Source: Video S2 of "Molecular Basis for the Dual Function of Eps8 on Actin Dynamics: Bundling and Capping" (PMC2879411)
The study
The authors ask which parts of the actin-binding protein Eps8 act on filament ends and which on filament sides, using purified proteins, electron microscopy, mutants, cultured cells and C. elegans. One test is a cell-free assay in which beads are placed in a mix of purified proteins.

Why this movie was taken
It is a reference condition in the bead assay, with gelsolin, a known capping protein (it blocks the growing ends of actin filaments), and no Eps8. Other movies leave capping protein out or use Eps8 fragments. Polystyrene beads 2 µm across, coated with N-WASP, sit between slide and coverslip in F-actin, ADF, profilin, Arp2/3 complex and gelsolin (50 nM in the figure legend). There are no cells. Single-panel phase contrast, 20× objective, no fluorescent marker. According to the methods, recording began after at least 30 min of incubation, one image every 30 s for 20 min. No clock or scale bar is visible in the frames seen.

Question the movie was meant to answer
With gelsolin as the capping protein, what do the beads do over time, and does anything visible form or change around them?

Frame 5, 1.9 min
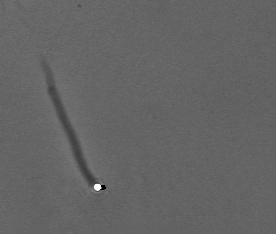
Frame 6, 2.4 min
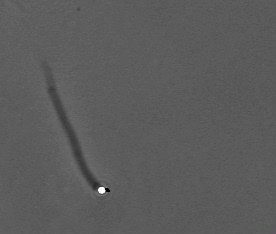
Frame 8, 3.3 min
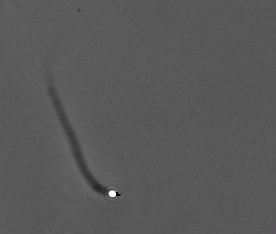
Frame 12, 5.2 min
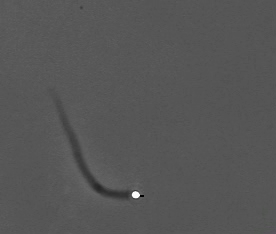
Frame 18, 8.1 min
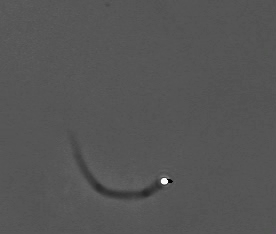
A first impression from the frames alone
Slowing, densification and turning recur roughly every four minutes, and the slowing weakens over time. Frames show: the bead slowed and left denser network at about 1.9, 6.2, 10.0 and 14.8 min, and a last abrupt turn began near 19.0 min without clear slowing. The gaps are about 4.3, 3.8, 4.8 and 4.2 min, or roughly 11-15 µm of path if the bright disc is 2 µm. The notes tied each slowing to density but never looked at the spacing. The slow steps also shrink in order: about 0.4 µm, then 0.9 µm, then only 10-15% short. Known: actin-driven beads and bacteria can move in a hopping mode with repeated build-up and release. Inference: this bead may sit near the boundary between smooth and hopping motion, with a damped, weak cycle. A coating defect revisited as the bead rotates is another option. With only four or five events, picked after the fact, chance spacing is quite possible.

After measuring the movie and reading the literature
Bead slowdowns leave denser actin, without regular rhythm
A bead pushed by a growing actin tail slowed six times, left a denser patch of tail each time and often turned there, but counting all six patches instead of the four first noticed gives no regular four-minute rhythm.

The test that would settle rhythm, fast and long recording of many beads, cannot be run: there is one gelsolin bead, sampled every 30 s. The speed-density link was also not clear in the two other movies that could be scored.

A bead coated with an actin nucleator is driven by the network it builds. The first reader saw it slow about every four minutes, leave denser tail and turn, with weaker slowing each time.

The slowing and density are real in this bead. An objective detector finds six dark patches, and 6 of 6 lie within one frame of a slow step; no circular shift of the record does this. The coupling holds without the two biggest dips (rho -0.50). Turning also belongs to the pattern: 4 of 4 named events have a turn of 10-16 degrees at the same vertex, about twice the random mean (p 0.003), but the match fails with one frame of tolerance, and half of the large turns are elsewhere. I had first missed this by testing the turn entering each step.

The rhythm does not survive counting. Two patches, near frames 17 and 35, lie between those listed and are about as prominent as the third and fourth. All gaps are then 4.2, 1.6, 2.3, 4.3 and 1.7 min (CV 0.47). The named four are very even (CV 0.04), but only one threshold isolates them, and the best four of six random events are as even in 5% of draws. Older tail does not continue the spacing. The claimed weakening rests mainly on one deep early dip, recorded while brightness was unsettled; density does not fall in order.

Is it hopping? Dayel et al. call motion smooth below 25% variation and pulsatile above 100%. Two of 41 steps exceed 25%, none reaches 100%, and the largest rise is 13%. The bead is mostly smooth with two interruptions; bursts shorter than 30 s would be missed. A rotating, uneven coat was tested because the patches form two similar triplets, but the next patch is absent where predicted.

What is seen: slow, dense and often turning spots in one bead. What is inferred: assembly continuing while advance falters. Surplus tail nearly matches missing travel at the first event, but poorly at several others, and a brief step in depth is not excluded. The source text and figures read report only whether beads move; Fig. S7 gives vesicle speeds. This is an ordinary example of fluctuating actin propulsion.

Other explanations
1. Weak hopping cycle (first reader), about 10%. For: slowing, density and turning coincide at 4 of 4 named events; their gaps have CV 0.04; peak deviations reach 71% and 28% of mean, beyond the 25% used by Dayel et al. for smooth motion, so 2 of 41 steps are not smooth by that rule. Against: none of the deviations reaches their 100% for pulsatile motion, the largest rise is only 13%, so there is no release burst at 30 s sampling; two comparable patches lie between the named ones; gaps of all six have CV 0.47; old tail does not extend the spacing; spacing is about seven bright-disc widths, not about one bead size.
2. Rotating bead with uneven coat, about 5%. For: two triplets at lags 95, 97, 97 px. Against: no strong patch at the predicted 331 px; old-tail correlation about -0.05 at that lag; turn signs at the paired events do not repeat. Rotation is not visible.
3. Step in depth (a tilted path looks shorter and darker), about 15% for event 1. Against: disc area 37-39 px at frames 4-6 and 38-40 at 12-16, but the disc is saturated and the halo dips at frame 6 (-8 against about -4). Not excluded.
4. Acquisition fault, about 5% for event 1: brightness is unstable to frame 6, but the extra density persists in later frames.

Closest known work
Nearest opened: PMC2738636 (Dayel et al. 2009, by keyword). Same: actin-driven beads, smooth and pulsatile motion, speed fluctuations even in the smooth regime. Differs: 5 µm ActA beads and simulation; pulses strong and about bead-sized. Left as new: only a description of irregular slow, dense, turning spots in one N-WASP/gelsolin bead.
PMC3486854 (opened): irregular curvature of spherical-bead paths, relevant to turning. PMC10152149 (opened): long comet speed and density tracks; passages read did not treat single slowings. PMC3281059 (opened): WCA beads and nanofibres; no comparable pausing in passages read. PMC532387 (abstract only): nanometre saltation. Bernheim-Groswasser periodic-bead work: known from memory and citations, not opened. PMC2172664 and PMC1305539 (guessed ids) are not in the open collection.

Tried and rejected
My first report said turning did not follow slowing. That used the turn entering each step (rho -0.15); the turn at the event vertex shows an association, so the statement is withdrawn. I also compared overall SD with Dayel's limits; peak deviation is the fairer measure and places this bead between their classes. Speed SD/mean is 14% overall, 7.5% after frame 6.
Other tests: speed autocorrelation, one isolated 0.25 at 9 steps (about 4.3 min, for the reader), 0.17 without the first dip; density autocorrelation 0.29 at 50 px (for the reader) and 0.24 at 95 px, too few cycles; strongest spectral peak 24 px, with weak ones at 85 and 44 px. Tail tip as a clock: too irregular. S4 density peaks at 2.6, 4.7, 9.6, 12.3, 16.9 min (gaps 2.1-5.0); S7 one peak, with repeated frames (145 unique of 208) and focus changes. S4 and S7 times assume 20 min total.

